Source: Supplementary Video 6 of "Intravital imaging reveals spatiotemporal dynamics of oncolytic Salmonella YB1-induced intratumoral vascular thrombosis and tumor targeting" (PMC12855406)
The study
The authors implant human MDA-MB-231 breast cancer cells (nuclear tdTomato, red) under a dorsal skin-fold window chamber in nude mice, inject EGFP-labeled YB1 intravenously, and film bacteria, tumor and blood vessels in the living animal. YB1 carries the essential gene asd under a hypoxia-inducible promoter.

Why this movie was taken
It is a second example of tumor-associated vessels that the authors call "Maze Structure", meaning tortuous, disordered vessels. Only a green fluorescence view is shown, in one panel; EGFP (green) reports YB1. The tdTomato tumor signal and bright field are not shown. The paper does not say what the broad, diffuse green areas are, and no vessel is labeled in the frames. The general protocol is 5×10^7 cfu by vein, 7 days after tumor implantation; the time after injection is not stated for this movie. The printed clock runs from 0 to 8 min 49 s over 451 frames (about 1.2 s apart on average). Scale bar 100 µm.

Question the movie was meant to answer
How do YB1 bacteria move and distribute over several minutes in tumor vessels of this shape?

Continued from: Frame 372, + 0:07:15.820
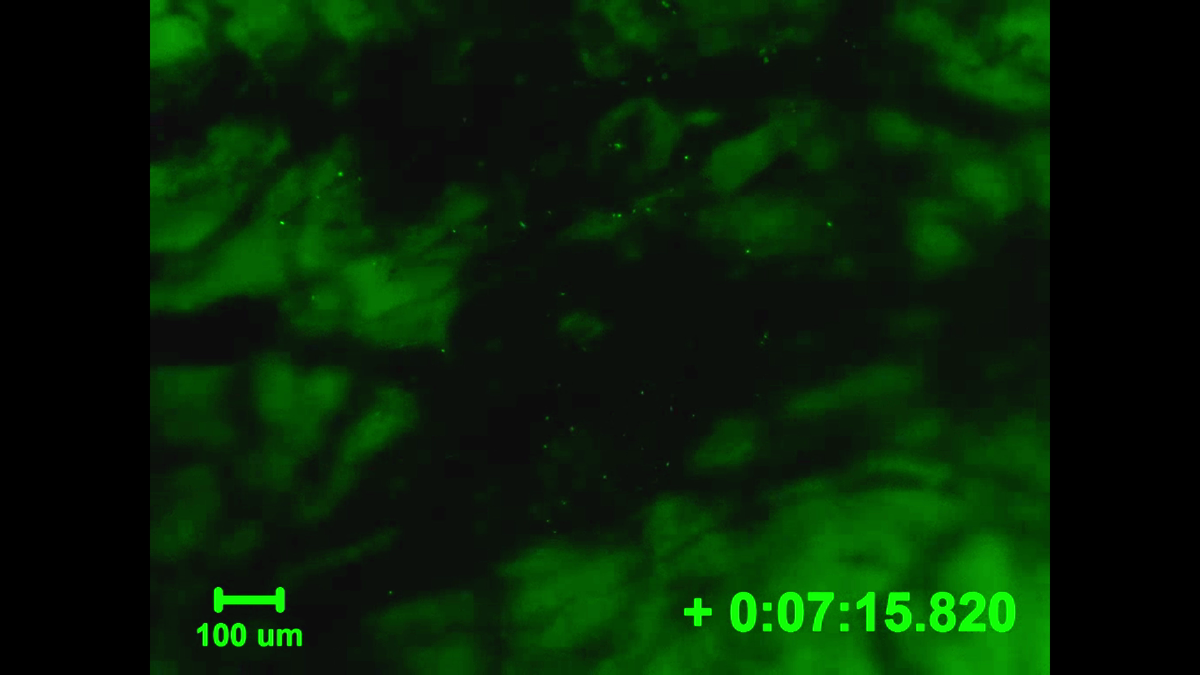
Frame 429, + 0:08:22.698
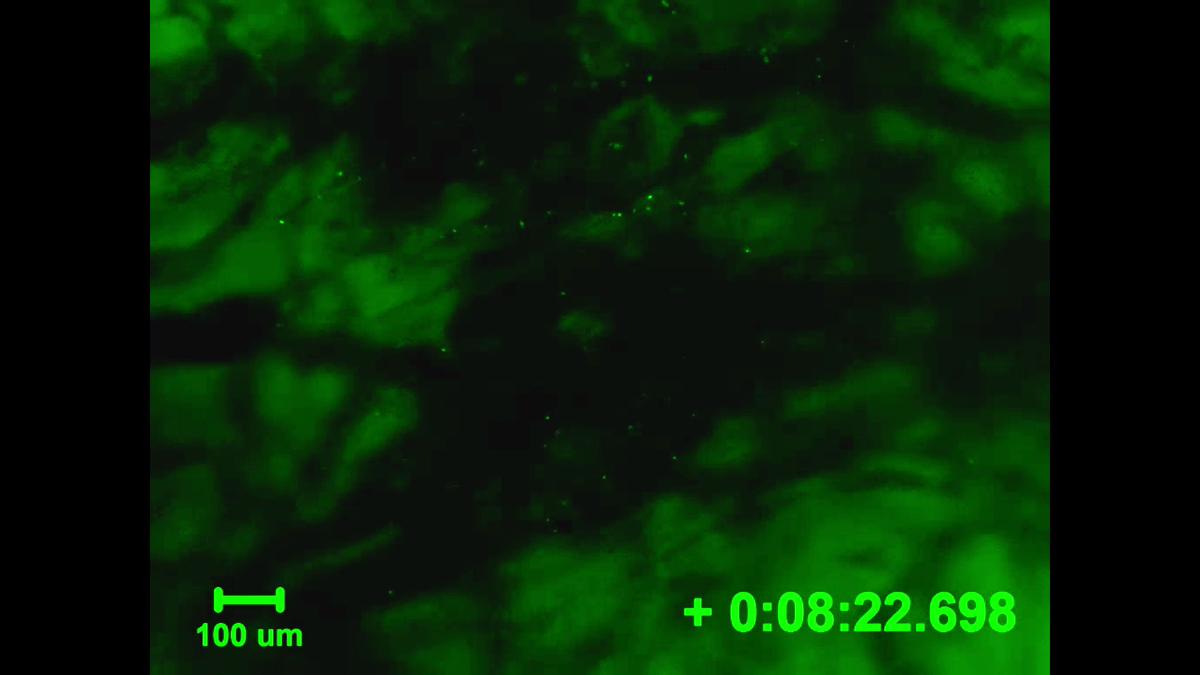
YB1 are delivered to the central row along the established line over these 67 s. A cell appears at the left end of the row near 7:36, passes behind its older members and by about 8:10 is stopping at the right end, nearly 90 µm on, where it makes a bright close pair with an older cell at 8:22. The cell that left this site at about 7:02 turns onto a side branch and settles roughly 50 µm beyond, so cells leaving the row can take different ways out.

Other routes carry traffic too. One cell crosses the upper part of the left-hand tissue toward the gap, about 110 µm at roughly 4 µm/s, and another in that tissue continues about 55 µm toward its upper edge. Below the upper tissue, a cell moves about 110 µm in the opposite sense, as one did near 0:50. Each route keeps its own direction, as expected of branches in a slow, tortuous network.

In the lower gap, the slow drifter reaches the edge of the lower-right tissue by about 7:37 and stays there. The two bright cells on the left-hand tissue and the older row members hold position.

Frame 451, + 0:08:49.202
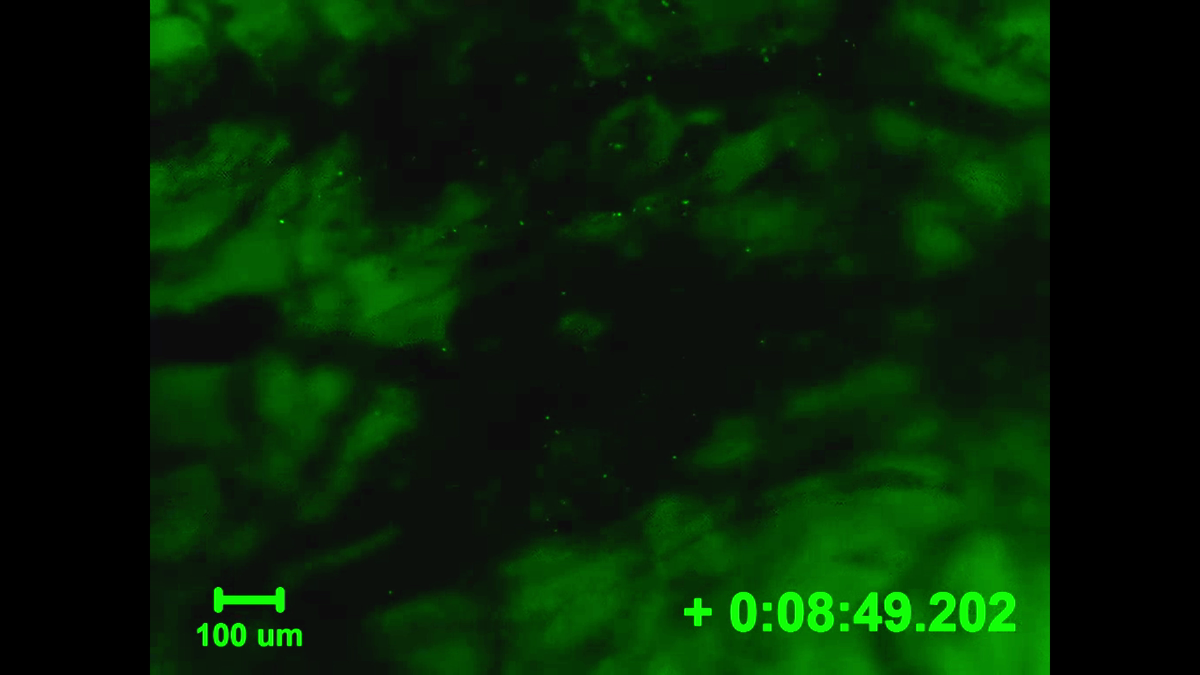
YB1 continue to pass through rather than collect at the central row. The newcomer in the bright close pair leaves near 8:30 and moves more than 35 µm along the usual line in about 5 s, near 7-8 µm/s, before it is lost beyond the row; its older partner stays. The point about 50 µm beyond the row end is a different cell, already resting there, which brightens in place. A stop of some 20 s followed by onward travel suggests weak tethering in slow flow more than capture at a sticky patch.

Meanwhile another cell enters the left-hand tissue from the dark space beside it, about where two cells entered near 6:00, and moves about 65 µm before slowing. The entry route is therefore still in use.

The two bright cells on the left-hand tissue, the older row members, the former drifter and several cells in the dark gap hold position.

The movie therefore ends with two populations: cells held for minutes, and cells moving in steps along shared lines. No colony growth or confirmed escape from vessels is shown.

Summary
YB1 *Salmonella* arrive by blood and must adhere, lodge or escape to stay in a tumor. The hypoxia-driven asd gene then favours growth where oxygen is low, but growth is not visible in this clip. YB1 appear as sparse EGFP points in two states. Many are held: the cell at the upper edge of the left-hand tissue, the short central row and several cells in the dark gap keep their sites for the whole 8:49, apart from a few micrometres of shared tissue drift. Others travel in steps along narrow, curved lines that later cells reuse. The main line runs from under the left-hand tissue, across the gap and past the central row. At least eight tracks follow parts of it, all in the same direction, at roughly 0.3-25 µm/s with pauses of seconds to more than a minute. In the lower gap, cells fan out from one area onto at least three branches. The simplest reading is slow flow or dragging along the walls of a branching network, with firm adhesion or trapping beside it. Brightness changes can still come from focus or compression. The broad patches are probably tissue background.

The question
The movie answers this in large part. YB1 move stop-and-go along shared, tortuous lines, each with its own direction, while many cells stay put for minutes. The main line is clearest at 0:13-1:36, when the first close pair leaves in single file, and at 6:00-6:46, when one cell crosses the left-hand tissue over about 300 µm. Branching is best seen at 5:30-6:45 in the lower gap. Below the upper tissue, cells run the opposite way at 0:42-1:03 and again after 7:16. With no vessel label, the lines cannot be confirmed as vessels, and the movie cannot show whether held cells are on walls, wedged or in tissue, or whether vessel shape causes the slow movement. Cells carried by fast blood could be missed at about one frame per second.

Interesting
1. The edge of the left-hand tissue is a repeated stopping place. The first close pair starts there, another cell starts there at 3:42 and again at 5:39, and the cell that crosses the tissue stops there at 6:46 for nearly half a minute. A narrowing, a bend or sticky endothelium could slow them. Confidence in the site is high, in the cause low. A vessel-wall label and a plasma tracer would test it.

2. Held cells sit within tens of micrometres of moving ones, and one held for well over a minute near the row leaves at about 7:02. Retention may be graded, from brief tethering to firm adhesion, as described for Borrelia in mouse vessels (PMC2542414). Confidence in the release is high, in the mechanism moderate. Adhesin or flagellar mutants and faster imaging would help.

3. Cells in the lower gap part onto different branches within seconds of each other. Flow dividing at a vessel junction would do this, as could independent swimming after a shared start. Confidence in the branching is high, in flow as the cause moderate. Inert beads of bacterial size, injected with YB1, would separate these.

